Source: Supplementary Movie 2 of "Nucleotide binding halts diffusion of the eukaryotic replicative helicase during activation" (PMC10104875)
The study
The authors assemble and activate CMG (Cdc45/Mcm2-7/GINS) from purified budding yeast (Saccharomyces cerevisiae) proteins on 23.6 kb linear DNA carrying one ARS1 replication origin. They then hold single DNA molecules between two optically trapped beads and track CMG under different nucleotide conditions. No cells are filmed.

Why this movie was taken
It is an example from the condition without ATP; the imaging buffer contains RPA and Mcm10. Green is the dye LD555 on Cdc45, a CMG subunit, so a spot reports labelled CMG. The DNA is not labelled; it is stretched along the long axis of the image at about 2 pN, without flow. The scan area also includes the edges of the two beads, at the left and right ends. Single panel, 2D confocal scans, 50 nm pixels, one frame every 5 s; printed clock 0 to 615 s. Scale bar 500 nm. The dye can photobleach during imaging.

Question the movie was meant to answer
What does the position of a CMG spot along the DNA do over time when no ATP is present?

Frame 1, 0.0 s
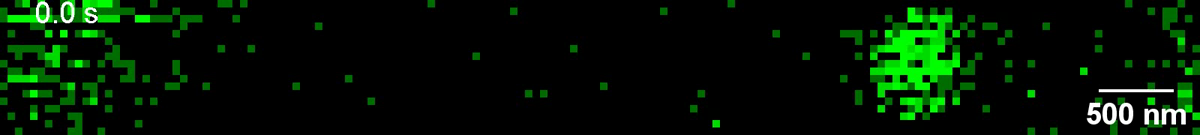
CMG is the motor that opens DNA at the eukaryotic replication fork: a ring of six Mcm2-7 ATPases made active by Cdc45 and GINS. At origins such as ARS1, Mcm2-7 is loaded as a double hexamer around duplex DNA. Known biochemistry shows that two CMGs then form and, with Mcm10, each melts DNA, expels one strand and moves 3′ to 5′ along the other, powered by ATP hydrolysis; RPA coats the exposed single strands. Here ATP has been withdrawn, so directional, fuel-driven travel should not be possible. What remains open is whether the ring stays fixed, slides thermally along the DNA or falls off. A ring gripping single-stranded DNA at a melted fork might be held in place, whereas one encircling duplex might slide.

At time zero, Cdc45 is concentrated in one compact spot on the otherwise dark span between the beads, nearer one bead, so labelled CMG is bound to the DNA at a single resolvable site. The spot is bright and about 600 nm across, probably diffraction blur plus display saturation; it could hold one complex or several, such as an unseparated pair. A single frame cannot reveal motion, or whether this site is ARS1. The signal at both ends comes from the bead edges.

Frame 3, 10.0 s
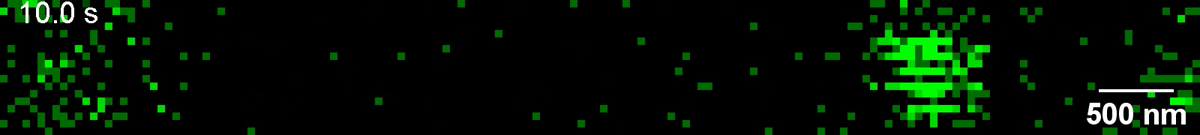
CMG stays bound over these first 10 s without ATP: Cdc45 persists as one compact spot on the same stretch of DNA, neither lost nor split into two separating complexes. The complex does not clearly travel. Its centre lies roughly 70 nm (about 200 bp) closer to the nearer bead by 5 s, then holds there at 10 s. That is small and did not continue, so it could be a slight thermal slide, a DNA or bead fluctuation, or localisation error. Any movement is therefore limited on this timescale, as expected if the ring is gripping its DNA, but 10 s is too short to exclude slow diffusion.

Some scan lines through the spot at 5 and 10 s are nearly dark, with signal returning at the same place in later lines. This is probably brief LD555 blinking rather than CMG leaving and rebinding.

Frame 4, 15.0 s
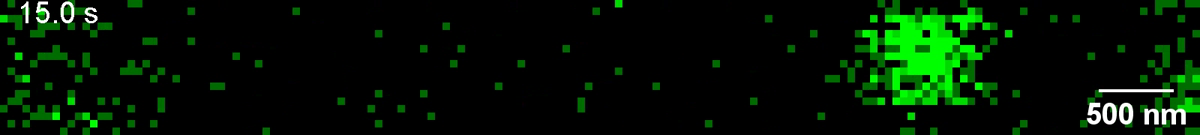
CMG remains bound to the same stretch of DNA at 15 s, with no resolvable travel along it. The Cdc45 spot's centre along the DNA axis agrees with its position at 10 s to within about a pixel (50 nm, roughly 150 bp), so the small offset seen at the start has not grown into a drift. The spot does sit slightly to one side, across the DNA axis, but sliding along the DNA cannot produce that. Sideways movement of the tether or beads, or blinking during different scan lines, is more likely.

The nearly dark lines have largely filled in, so Cdc45 signal has recovered in place. That supports LD555 blinking rather than loss of CMG. A ring held on its DNA without fuel would look like this, but so would diffusion too slow to resolve in 15 s.

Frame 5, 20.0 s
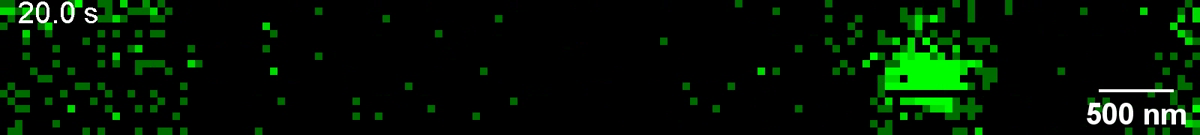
CMG is still held at the same site after 20 s without ATP. The centre of the Cdc45 signal along the DNA matches its 15 s position to within about a pixel (roughly 150 bp), so there is neither directed travel nor a resolvable thermal slide over this interval.

What changes is the light output from the complex. The first scan lines across it give only sparse signal, then Cdc45 becomes strongly bright within a line or two, drops out for about one line and returns, all at the same place on the DNA. Such abrupt switching fits LD555 blinking better than CMG unbinding and rebinding, which would have to recur at exactly this site. The bright part now lies on the opposite side across the DNA axis from 15 s, which favours blinking, perhaps with some tether wobble, as the source of that sideways offset.

A stably gripped ring remains plausible, but slow diffusion needs a longer record to exclude.

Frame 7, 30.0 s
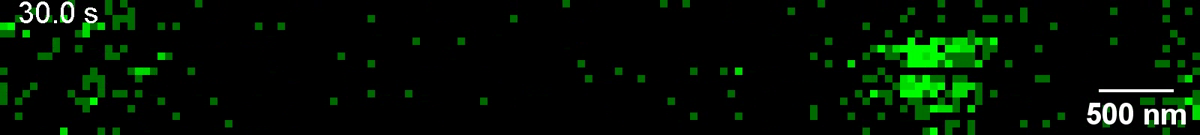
CMG stays bound at the same site through 30 s without ATP, with no directed travel. At 25 s Cdc45 fills a full, strong spot whose centre along the DNA matches that at 20 s. The return of signal across the whole spot supports the view that the earlier gaps were dye dark states rather than CMG leaving.

By 30 s the complex gives less light: the Cdc45 signal is patchier and interrupted by nearly dark scan lines, but it reappears in later lines over the same DNA. LD555 blinking probably explains this. If the site holds more than one labelled CMG, photobleaching of one dye could also contribute, but only a lasting drop would show that. The centre agrees with that at 25 s to within about 20 nm (roughly 60 bp), less than the frame-to-frame scatter, so there is no sign of sliding. A held ring still fits, and slow diffusion remains possible.

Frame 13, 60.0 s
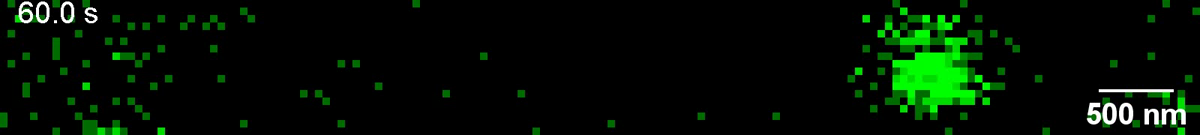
CMG stays on the same stretch of DNA for another 30 s without ATP, with no resolvable slide. The centre of the Cdc45 spot scatters by only about 20 nm (roughly 60 bp) from frame to frame, which is about its localisation error. Averaged over the first minute it may have crept some 50 nm towards the nearer bead, a change so small that tether or stage drift could account for it.

A minute at one site makes fast thermal sliding unlikely for this complex. In other single-molecule work, CMG that has moved onto duplex DNA can diffuse along it, so this ring is probably gripping its DNA, perhaps around single-stranded DNA at a melted site. The unlabelled DNA cannot show that, and slow diffusion within the error remains possible.

Cdc45 signal is striped and patchy at 45 and 55 s but dense at 50 and 60 s. This reversibility favours LD555 blinking over the lasting photobleaching considered at 30 s, and gives no sign that CMG has dissociated.

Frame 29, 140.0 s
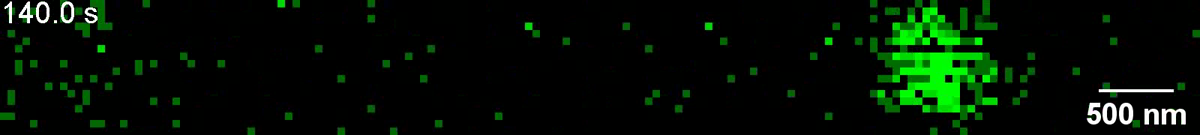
CMG has now held the same site for 140 s without ATP. The centre of the Cdc45 signal along the DNA varies by only about a pixel (50 nm, roughly 150 bp) over these 80 s, with no cumulative drift towards either bead, and the spot neither splits nor lengthens along the DNA.

The longer wait makes this a stronger test. In other single-molecule work, ATP-fuelled yeast CMG unwinds at roughly 5–10 bp per second, which would carry it about 400–800 bp in this interval, enough to see. Freely sliding rings should also have wandered further, so any remaining diffusion must be very slow. CMG is probably held by tight contacts between the ring and its DNA, with no ATP hydrolysis to drive stepping, though the melted state of that DNA remains unseen.

Cdc45 still drops out for single scan lines, most clearly at 140 s, and returns in place, so blinking continues without a clear permanent bleaching step or loss of CMG.

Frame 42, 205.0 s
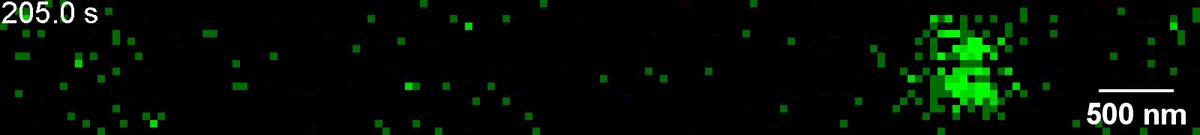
CMG may have just begun to slide, and may have lost a labelled partner at the same moment. Through 200 s Cdc45 stays centred on the same site to within about a pixel, but by 205 s its signal lies about 220 nm (roughly 700 bp) closer to the nearer bead, and the DNA it had occupied is mostly dark. This far exceeds the earlier scatter, with no comparable shift at the visible bead edge.

Covering 700 bp within 5 s is far faster than the 5–10 bp per second of ATP-fuelled unwinding, so a thermal slide, probably of a ring around duplex DNA, fits better than stepping. Without ATP, CMG's hold may be loose enough to slip.

In the same frame Cdc45 light falls to about 60% of its average during the hold, its lowest yet. If that lasts, the spot held two labelled complexes, perhaps an unseparated pair, and one dye bleached or one CMG left; a pair could also have held each other in place. Loss of one signal would not by itself shift the centre this far, because two complexes about 400 nm apart would have made a visibly longer spot. Blinking could still explain the dimming, and one displaced position does not establish wandering.

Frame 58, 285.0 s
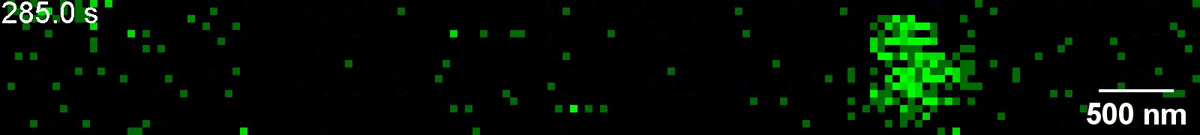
CMG is now sliding back and forth along the DNA without ATP, which supports the thermal slide suspected at 205 s. From there Cdc45 moves about 250-300 nm away from the nearer bead by 220 s, returns past its 205 s position by 245 s, then drifts away again, covering about 300 nm (roughly 900 bp) between 270 and 285 s. It ends beyond its original site on the far side. The visible bead edge shows no matching sequence of shifts, so tether movement is unlikely.

Reversals and steps this fast do not fit a 3′-to-5′ motor; they fit one-dimensional diffusion, very roughly 10⁻³ µm²/s. The ring probably still encircles the DNA, likely duplex, but without bound ATP its contacts are too weak to hold position.

The dimming at 205 s was lasting: Cdc45 light has averaged about half its level during the hold ever since. The stationary spot therefore probably contained two labelled complexes, one of which bleached or left just as motion began. The survivor still moves as one compact spot, so bleaching alone cannot explain its wandering. Loss of a partner that helped hold it is one possible trigger, but a coincident bleaching event, or release from another constraint, would look the same.

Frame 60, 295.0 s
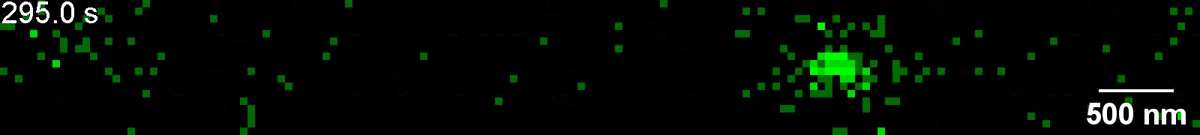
CMG is sliding further and faster along the DNA without ATP. Cdc45 moves about 140 nm farther from the nearer bead by 290 s, then about 350 nm more by 295 s, a total of roughly 500 nm or 1.6 kb in 10 s. The site it left is nearly dark and only one compact spot remains, so the labelled complex still seen has moved as a unit, with no visible partner left behind. The visible bead edge shows no comparable shift.

This continues the outward run that began near 270 s, but one run in the same direction is not evidence of a motor: random walks produce such runs, and about 160 bp per second is far above fuelled unwinding. The ring is probably diffusing on duplex DNA with a loose, ATP-free grip. My diffusion estimate of 10⁻³ µm²/s now looks too low; these steps suggest nearer 10⁻², though two steps define it poorly.

At 295 s Cdc45 emits strongly in only a few scan lines, dipping below the halved level seen since 205 s. Blinking of a single remaining dye is the likeliest reason.

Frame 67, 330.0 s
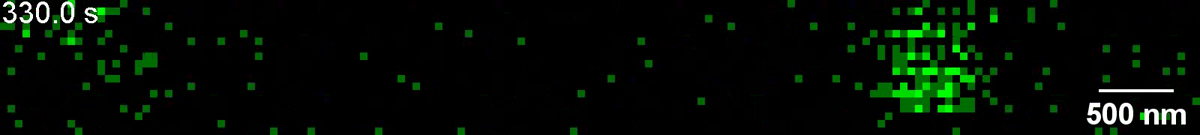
CMG has reversed and slid back toward the nearer bead, the strongest sign yet that it diffuses on DNA without ATP rather than stepping. The Cdc45 spot pauses between 295 and 310 s, staying within about 110 nm. It then moves roughly 270 nm back by 320 s, nearly all of it in the first 5 s, about 90 nm more by 325 s and some 300 nm more by 330 s. That is about 650 nm, or 2 kb, in 20 s, undoing the outward run from 285 to 295 s and returning CMG close to its original stretch. The visible bead edge does not follow.

A ring committed to one strand should not retrace its path; a ring sliding on duplex probably would. Pauses may be chance, or brief tighter contacts with DNA. These steps suggest a few times 10⁻³ µm²/s, so my 10⁻² estimate leaned too heavily on two large steps.

Cdc45 light recovers from its 295 s dip, but only to about half the level of the first 200 s. The dip was therefore probably blinking, while the loss at 205 s has not reversed. CMG stays on DNA as one compact spot.

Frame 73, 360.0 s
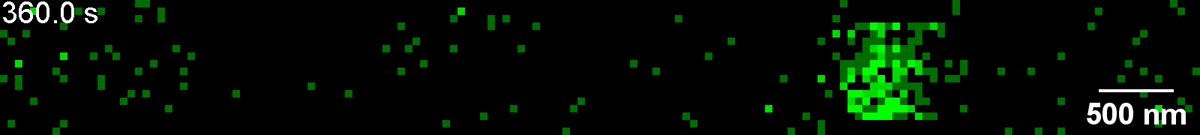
CMG is still sliding along the DNA without ATP, but in smaller steps than during its return before 330 s. Cdc45 holds its position to within a pixel at 335 s, then wanders roughly 150 nm away from the nearer bead by 355 s, with a small reversal at 350 s that is within localisation error. It moves another 150 nm or so by 360 s. The net shift is about 300 nm (roughly 900 bp), with no matching movement of the bead edges.

The direction is again opposite to the preceding run, as expected for diffusion. These steps give nearer 10⁻³ µm²/s, below the estimate from 310-330 s. Six steps cannot separate chance from a real change in grip, but the ring may alternate between tighter and looser contacts with DNA.

Cdc45 is sparse at 335 and 345 s yet dense at 355 s, so the dye is blinking rather than bleaching permanently. CMG stays bound as one compact spot, consistent with a ring that remains closed around DNA, probably duplex.

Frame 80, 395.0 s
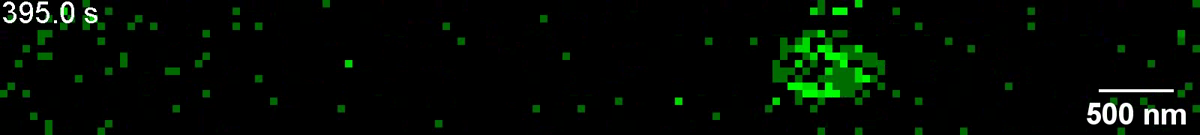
CMG keeps sliding both ways along the DNA without ATP, reversing once more. Cdc45 moves roughly 200-250 nm toward the nearer bead between 360 and 370 s and is at nearly the same place at 380 s. It then lies about 350 nm farther from that bead by 385 s, stays within a pixel at 390 s and shifts nearly 300 nm outward by 395 s. The net displacement from 360 s is nearly 400 nm (about 1.2 kb) away from the nearer bead, with no matching movement of the visible bead edge.

These steps give about 3-4 × 10⁻³ µm²/s, like the 310-330 s return, so the smaller steps before 360 s may have been chance; the tight-to-loose grip switch I suggested there is not needed. CMG probably still encircles duplex DNA, loosely enough for thermal motion to push it either way.

Cdc45 drops out for some scan lines and returns, as in blinking, and CMG neither dissociates nor splits.

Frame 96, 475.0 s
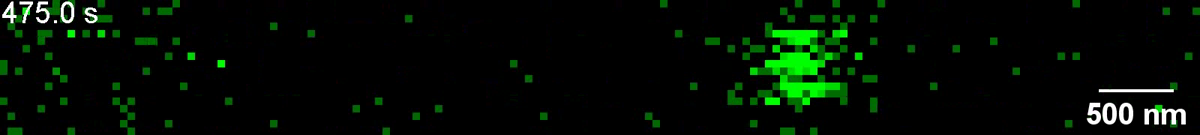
CMG stays on the DNA without ATP but is much less mobile for about 40 s. From 395 to 435 s the Cdc45 spot remains within roughly 150 nm along the DNA, edging about 100 nm outward after 400 s. Between 435 and 450 s it shifts about 270 nm (roughly 800 bp) farther from the nearer bead, and it reaches its farthest point, some 50 nm beyond, at 455 s. By 475 s it has come back about 150 nm, well above localisation error, so CMG has reversed again. The visible bead edge does not follow.

These displacements give only about 5 × 10⁻⁴ µm²/s overall, and nearer 1-2 × 10⁻⁴ in the quietest part. At my earlier 3 × 10⁻³, CMG should typically wander nearly 500 nm in 40 s, so I dismissed changes in grip too quickly at 395 s. The ring may intermittently make tighter contacts with DNA, or meet a local obstacle such as bound protein, then slip free. Neither is visible here, and chance remains possible.

Cdc45 at 475 s is as strong as in most frames since 205 s, still about half the original level, in one compact spot with no sign of splitting or dissociation.

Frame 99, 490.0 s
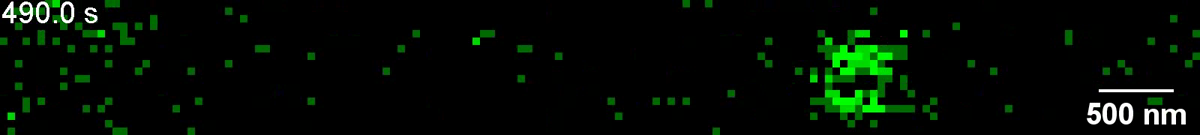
CMG has slipped free of its quiet phase and is sliding back toward the nearer bead, still without ATP. Cdc45 moves roughly 60 nm by 480 s, then about 210 nm and 135 nm in the next two frames, a total near 400 nm or 1.2 kb in 15 s. The visible bead edge does not follow. This continues, faster, the return that began after 455 s.

These steps give about 2 × 10⁻³ µm²/s, close to the earlier mobile phases. Three steps in one direction are common in a random walk, and about 80 bp per second is too fast for fuelled unwinding. The slide also undoes about half of the outward drift after 380 s. The slow phase was thus temporary, whether it reflected tighter ring-DNA contacts, an obstacle or chance.

Cdc45 light at 485 and 490 s is typical of the level since 205 s, with a few dark scan lines from blinking, and CMG remains one compact spot on the DNA.

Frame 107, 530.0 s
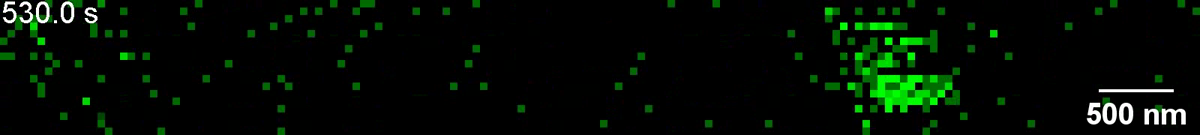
CMG has slowed again after its slide, edging toward the nearer bead without ATP. From 490 to 505 s Cdc45 stays within about a pixel, then moves roughly 150-200 nm by 515 s. It seems to slip back some 60 nm at 525 s, little more than the error, and ends about 240 nm (roughly 750 bp) from its 490 s site. The visible bead edge shows no matching shift.

These steps give about 5 × 10⁻⁴ µm²/s, like the 395-475 s phase but on different DNA. A single fixed obstacle therefore cannot explain both. Changing ring-DNA contacts are a reasonable guess, although chance remains possible.

At 530 s the later scan lines place Cdc45 perhaps 100 nm closer to the nearer bead than the earlier ones. CMG may have slid while being scanned, though sparse photons could mimic this. Cdc45 dims at 510, 515 and 525 s but is back at its level since 205 s by 530 s, favouring blinking, and CMG remains one compact spot.

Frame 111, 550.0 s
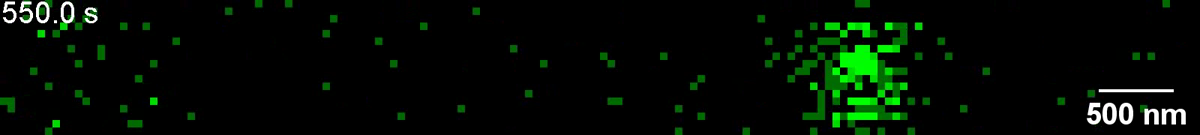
CMG has turned round and is sliding slowly away from the nearer bead, still without ATP. Cdc45 moves back perhaps 80 nm by 535 s, holds within error at 540 s, then shifts about 150 nm by 545 s and slightly more by 550 s. The net 200-250 nm (600-750 bp) roughly cancels the 490-530 s drift, so CMG is back near its 490 s site. The visible bead edge does not follow.

Retracing its path again fits diffusion, probably on duplex DNA, rather than a motor committed to one strand. The steps give at most about 7 × 10⁻⁴ µm²/s, part of it localisation error. Mobility therefore stays low, but CMG is not locked in place, which favours looser or tighter ring-DNA contacts over a fixed block.

The slide I suggested within the 530 s scan did not continue at 535 s, so sparse photons may explain it. Cdc45 dims at 540 s but is dense again by 550 s, so blinking continues without lasting bleaching, and CMG remains bound.

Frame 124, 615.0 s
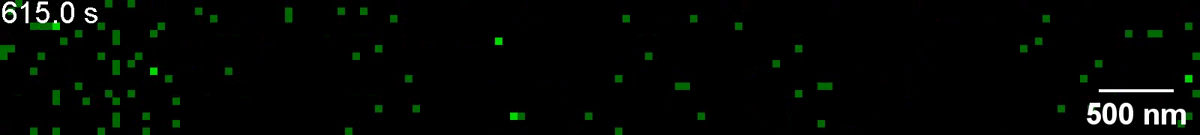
Until its signal ends, CMG keeps sliding on the DNA without ATP, mostly in small steps. Cdc45 shifts about 150 nm farther from the nearer bead by 570 s, jumps roughly 230 nm toward it by 575 s and falls back about 170 nm by 580 s. It then rests within 10 nm to 590 s and is near its 550 s position at 595 s. The brief excursion shows that CMG is still mobile and was not locked in a slow state.

During the 595 s scan, Cdc45 is strong for a few lines, then goes dark within one line. No spot reappears anywhere on the DNA from 600 to 615 s, far longer than earlier blinks. LD555 photobleaching is the simplest explanation, but CMG dissociation would look the same. Sliding off an end is unlikely, since CMG was last seen well away from both beads. Cdc45 light had fallen to half at 205 s and held there, so this second all-or-none loss makes two labelled complexes at first, then one, the likeliest count.

Overall, without ATP one CMG stayed bound for nearly 600 s and, after about 200 s, moved both ways with pauses. This fits thermal diffusion, probably on duplex DNA, rather than unwinding.

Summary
CMG is a ring-shaped helicase: Mcm2-7 hydrolyses ATP to move 3′ to 5′ on one DNA strand, while Cdc45 and GINS activate it. Here labelled Cdc45 reported one compact CMG spot without ATP. For 200 s CMG held one site, creeping less than about 100 nm. Between 200 and 205 s two things changed together: the spot moved by about 220 nm, and its Cdc45 light fell to about half and stayed there. The spot therefore probably held two labelled complexes, one of which bleached or left. The remaining CMG moved back and forth, ran outward from the nearer bead by about 500 nm (285–295 s), then returned about 650 nm (310–330 s). Further reversals alternated with quieter phases, notably 395–435 s. Its full range was about 1.4 µm, or 4.5 kb. The visible bead edge did not follow, so this was probably thermal sliding of a ring around duplex DNA, whose grip weakens without ATP. Cdc45 signal ended abruptly during the 595 s scan, by photobleaching or dissociation. The strand state of the DNA and the origin position were never visible.

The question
Without ATP, the CMG spot neither stays fixed nor travels steadily: after a long hold it wanders in both directions. For this spot the movie answers clearly. The hold is seen from 0 to 200 s. The outward run at 285–295 s, return at 310–330 s and reversals at 360–395 s and 475–490 s show bidirectional movement. By 475 s CMG lay about 0.9 µm from its 30 s site, an average of about 6 bp per second. That resembles motor speed, so endpoints alone would mislead; the reversals and steps of 100 bp per second or more support diffusion. In the study's ATP example the moving CMG spots instead keep one direction each, one of them averaging roughly 10 bp per second. One molecule only partly answers for CMG generally, and it cannot alone show that missing ATP causes the sliding.

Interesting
First, motion began in the same 5 s interval in which half the Cdc45 light was lost. Later diffusion (about 1.4 × 10⁻³ µm²/s) would have carried CMG some 700 nm during the hold. A head-to-head pair may have pinned itself in place until one member left; in cryo-EM, newly formed yeast CMGs stay tethered as a dimer (PMC9242855). Alternatively, one dye bleached by coincidence as CMG slipped from melted DNA onto duplex, lost residual nucleotide or left a blocking protein. The coincidence is clear, its cause unknown. In the study's ATP example of a splitting pair, the shared spot also sat still for about 150 s, so a hold need not reflect missing ATP. Two-colour Cdc45, lower laser power, and ATPγS added or washed out would separate these.

Second, mobility varied several-fold, with slow phases on different DNA. CMG may switch between tighter and looser contacts. I am moderately unsure: a walk at constant diffusion gives so quiet a spell about one time in twenty. Change-point analysis of many traces, DNA-contact mutants and varied salt would test this, and mapping pauses to sequence would reveal fixed obstacles.

Third, CMG slid for minutes without leaving DNA, suggesting a topologically closed ring. Stably loaded Mcm2-7 rings also slide slowly on DNA (PMC7998030). Retention to about 595 s is clear; closure is inferred. High-salt washes, a cleavable Mcm ring and free DNA ends would test it, while lower laser power would distinguish bleaching from dissociation.

